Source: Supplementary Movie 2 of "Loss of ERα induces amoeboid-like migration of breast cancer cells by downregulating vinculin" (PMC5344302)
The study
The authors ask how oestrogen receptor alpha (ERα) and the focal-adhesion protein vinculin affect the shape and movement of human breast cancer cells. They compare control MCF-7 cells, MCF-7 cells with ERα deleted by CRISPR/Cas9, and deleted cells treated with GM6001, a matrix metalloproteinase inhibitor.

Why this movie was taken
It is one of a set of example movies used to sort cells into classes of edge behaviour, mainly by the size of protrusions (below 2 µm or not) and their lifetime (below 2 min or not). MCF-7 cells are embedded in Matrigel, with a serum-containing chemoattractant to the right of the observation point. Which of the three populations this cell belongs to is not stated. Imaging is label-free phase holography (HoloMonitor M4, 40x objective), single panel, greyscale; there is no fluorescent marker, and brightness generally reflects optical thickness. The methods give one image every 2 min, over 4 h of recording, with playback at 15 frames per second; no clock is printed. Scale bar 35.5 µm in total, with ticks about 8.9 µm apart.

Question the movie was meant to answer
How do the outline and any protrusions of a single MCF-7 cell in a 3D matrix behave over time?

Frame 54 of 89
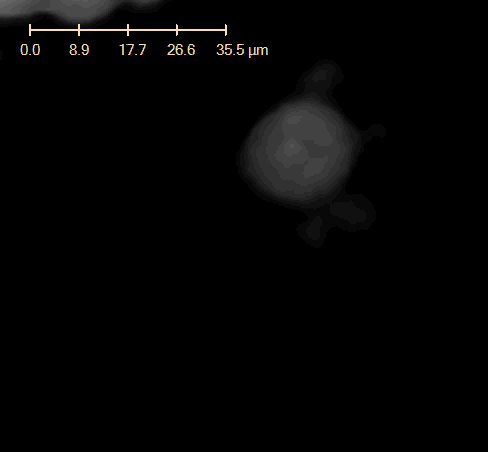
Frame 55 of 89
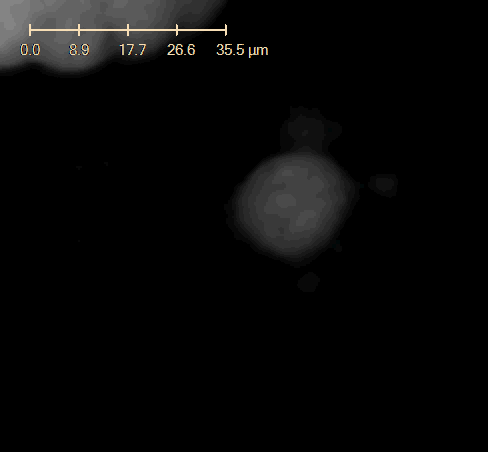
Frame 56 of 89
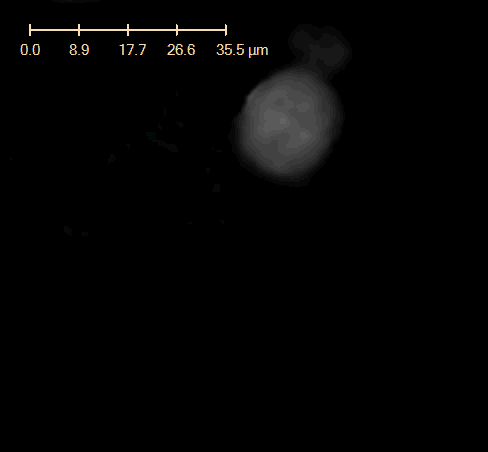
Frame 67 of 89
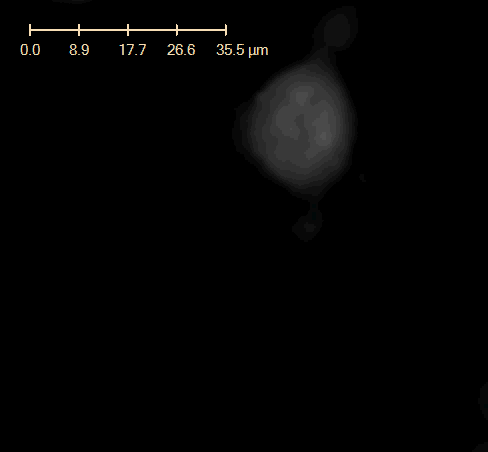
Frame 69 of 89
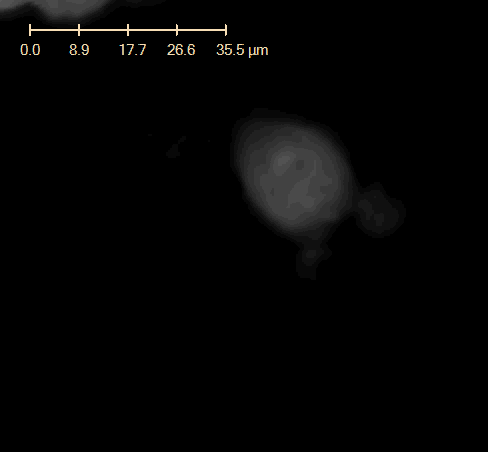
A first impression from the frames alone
Faint specks mark places where lobes later fill, suggesting a thin standing protrusion hidden below the display cutoff. Seen: in frame 61 the lower apron of frame 58 is reduced to about three isolated specks off the lower and lower-serum flank. In frame 63 lobes stand there again. The lower-left and lower lobes lie at nearly the same angles from the body centre as two of the specks; the third match is looser. A speck beside the serum-facing flank in frames 66-67 is followed by a lobe there in frame 68. The draining prongs of frames 41-42 are followed by refilling in frame 43. In frame 46 specks remain where the opposite lobe has just gone. Inference: the cell may keep very thin, possibly anchored, sheets or tethers, and pump cytoplasm in and out of them, rather than making and destroying a new protrusion each time. If so, a lifetime scored from visible thickness would measure filling cycles and could call a long-lived structure short-lived. That matters for the 2 min criterion. Alternatives are repeated blebbing at weak cortex, or chance overlap with phase noise.

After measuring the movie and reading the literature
Faint specks do not reliably foretell cell lobes
In one filmed breast cancer cell, faint specks beside the cell are partly its own material, but outside the few frames first picked out they foretell new lobes no better than random angles, and no hidden thin protrusion was detected at the one emptied site that could be checked.

Stated first: the decisive tests, raw unclipped phase and a membrane marker, cannot be run on this file. The substitutes go against the idea but cover one cell, and the unclipped check covers one site.

The question is whether this cell keeps thin protrusions standing and merely fills and empties them. The faint specks exist. Frame 61 has three islets off its lower and serum-facing edge; frame 63 has lobes near two of their angles, the third about 20° away. Specks near the body number 71 where 26 are expected from background, and are larger, so more than half are probably cell material. The full sequence is less striking than the sampled stills: the lobe near 250° is visible in frames 60 and 62, the prongs of frames 41-43 never disappear, and the specks of frame 46 are not refilled in the next three images.

Do specks predict lobes better than rotated angles? Over all clean frames, weakly: a lobe follows in 11 of 27 frames (mean 0.27 against 0.16, p=0.039, interval of the difference including zero). The reader's own frames carry it: 3 of 5 (p=0.018). In the other 22 frames it is not seen (0.19 against 0.16, p=0.30), though a modest effect is not excluded. In Supplementary Movie 7, the paper's other 'unstable lamellipodium' cell, it is also absent (p=0.77, 50 frames). The same measurement readily finds ordinary lobe persistence in both movies.

The most direct check is an accident of recording. In frame 39 the background rises above the display cutoff, so thin material is no longer clipped. A serum-facing prong of mean level 12.9 stood there in frame 38. In frame 39 its place holds 0.77 levels, within noise (SD 1.03), while an artificial residue of 4 levels would be found 99% of the time. The serum-facing side shows nothing above noise. A bare tether could be thinner still.

What remains is ordinary. Lobes favour the same angles for a few images (correlation 0.55 after one image, about 0.1 after eight). Short gaps often keep lit pixels and longer gaps go dark. Periphery and body trade phase, though defocus could do likewise. Bleb cycles within minutes (PMC4632591) and lamellipodial cycling around anchored filopodia (PMC4167701) are described. Mechanism here is untested.

The source passages, Figs 3 and 7, and the supplementary legends and Supplementary Fig. 2 do not discuss specks or cutoff. The caution about a 2 min lifetime criterion is fair, but follows from imaging every 2 min with a coarse cutoff, without any hidden standing structure.

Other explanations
1. Standing thin sheet or tether, filled and emptied (the reader's). The direct tests, raw phase and a membrane marker, cannot be run here. Against: in frame 39 the background rises above the cutoff, so thin material is not clipped. A serum-facing prong of mean level 12.9 (56 µm²) stood in frame 38; at its body-registered site in frame 39 the signal is 0.77 levels (null SD 1.03, 95% limit 1.66; 22% of null sites are as high). An injected 4-level residue is detected 99% of the time, a 2-level one 62%. No sector on the serum-facing side exceeds the null limit. This is 1 site at 1 time. Specks do not predict lobes in the 22 unpicked frames or in Movie 7. For: frames 60, 61 and 66; the weak overall p=0.039. About 6%.

2. Phase noise coinciding with later lobes. For: frames 4, 18, 34, 40 and 64 are full of near-threshold noise; about 37% of near specks are expected from background. Against: near excess and larger size. About 10% as the whole account.

3. Focus or background-offset flicker making a steady lobe vanish and return. For: background jumps between frames; other movies show what look like unwrapping faults and a blank frame. Against: lobes change angle and shape, and the lost prong is absent with the cutoff lifted. About 4% as the main cause; partial contribution likely.

4. Repeated blebbing at weak cortex: one version of the favoured account, not separable without membrane and actin markers.

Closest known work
Nearest opened: PMC4632591 (passages), a model of bleb retraction, describing expansion over 10-30 s and cortex-driven retraction over 1-2 min that lets the process start again. Same: repeated cycles within minutes. Differs: no standing sheet, no display threshold.
PMC4167701 (passages opened): lamellipodia cycle around filopodia with shaft adhesions. Same in idea: a thin anchored structure with a broader protrusion advancing and retreating around it. Differs: fibroblasts on glass or gel, fluorescence, cycles of about a minute.
PMC7477226 (passages opened): commercial holographic system with Matrigel; states limits for fine protrusions with a 20x objective. Same: the measurement limit.
PMC6089916 (not opened; abstract opening): phase imaging of amoeboid and mesenchymal cancer cells in 3D collagen.
PMC5532237 (not opened; abstract opening): bleb site selection from cell shape in Dictyostelium.
Left as new: nothing shown; only the untested standing-remnant idea for this cell.

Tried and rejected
Forward test over three lobe thresholds: p=0.015, 0.047, 0.028, with no past excess. A stricter noise cut (15 frames) gave p=0.072, 0.042, 0.022. Not accepted as support because it is lost when the reader-picked frames are left out, the bootstrap interval includes zero, and it did not repeat in Movie 7. An earlier sign-flip version gave p=0.077 against all empty angles and 0.036 against nearby ones.
Conditioning on a recent lobe: speck sites 0.53 (0.19-0.88, 17 sectors in 8 frames) vs empty 0.31 (0.23-0.40): too few to separate.
Frame 40 as a second unclipped test: site 2.62 vs null 1.60, p=0.21, but power at 4 levels is only 36%; not counted.
First polar map included a false arc near 110° from the scale bar; masked later.
Movies 3 and 5: Movie 3 gave one usable frame, Movie 5 had almost no lobes.
Power limit: the 22-frame test leaves differences up to about 0.17 open.

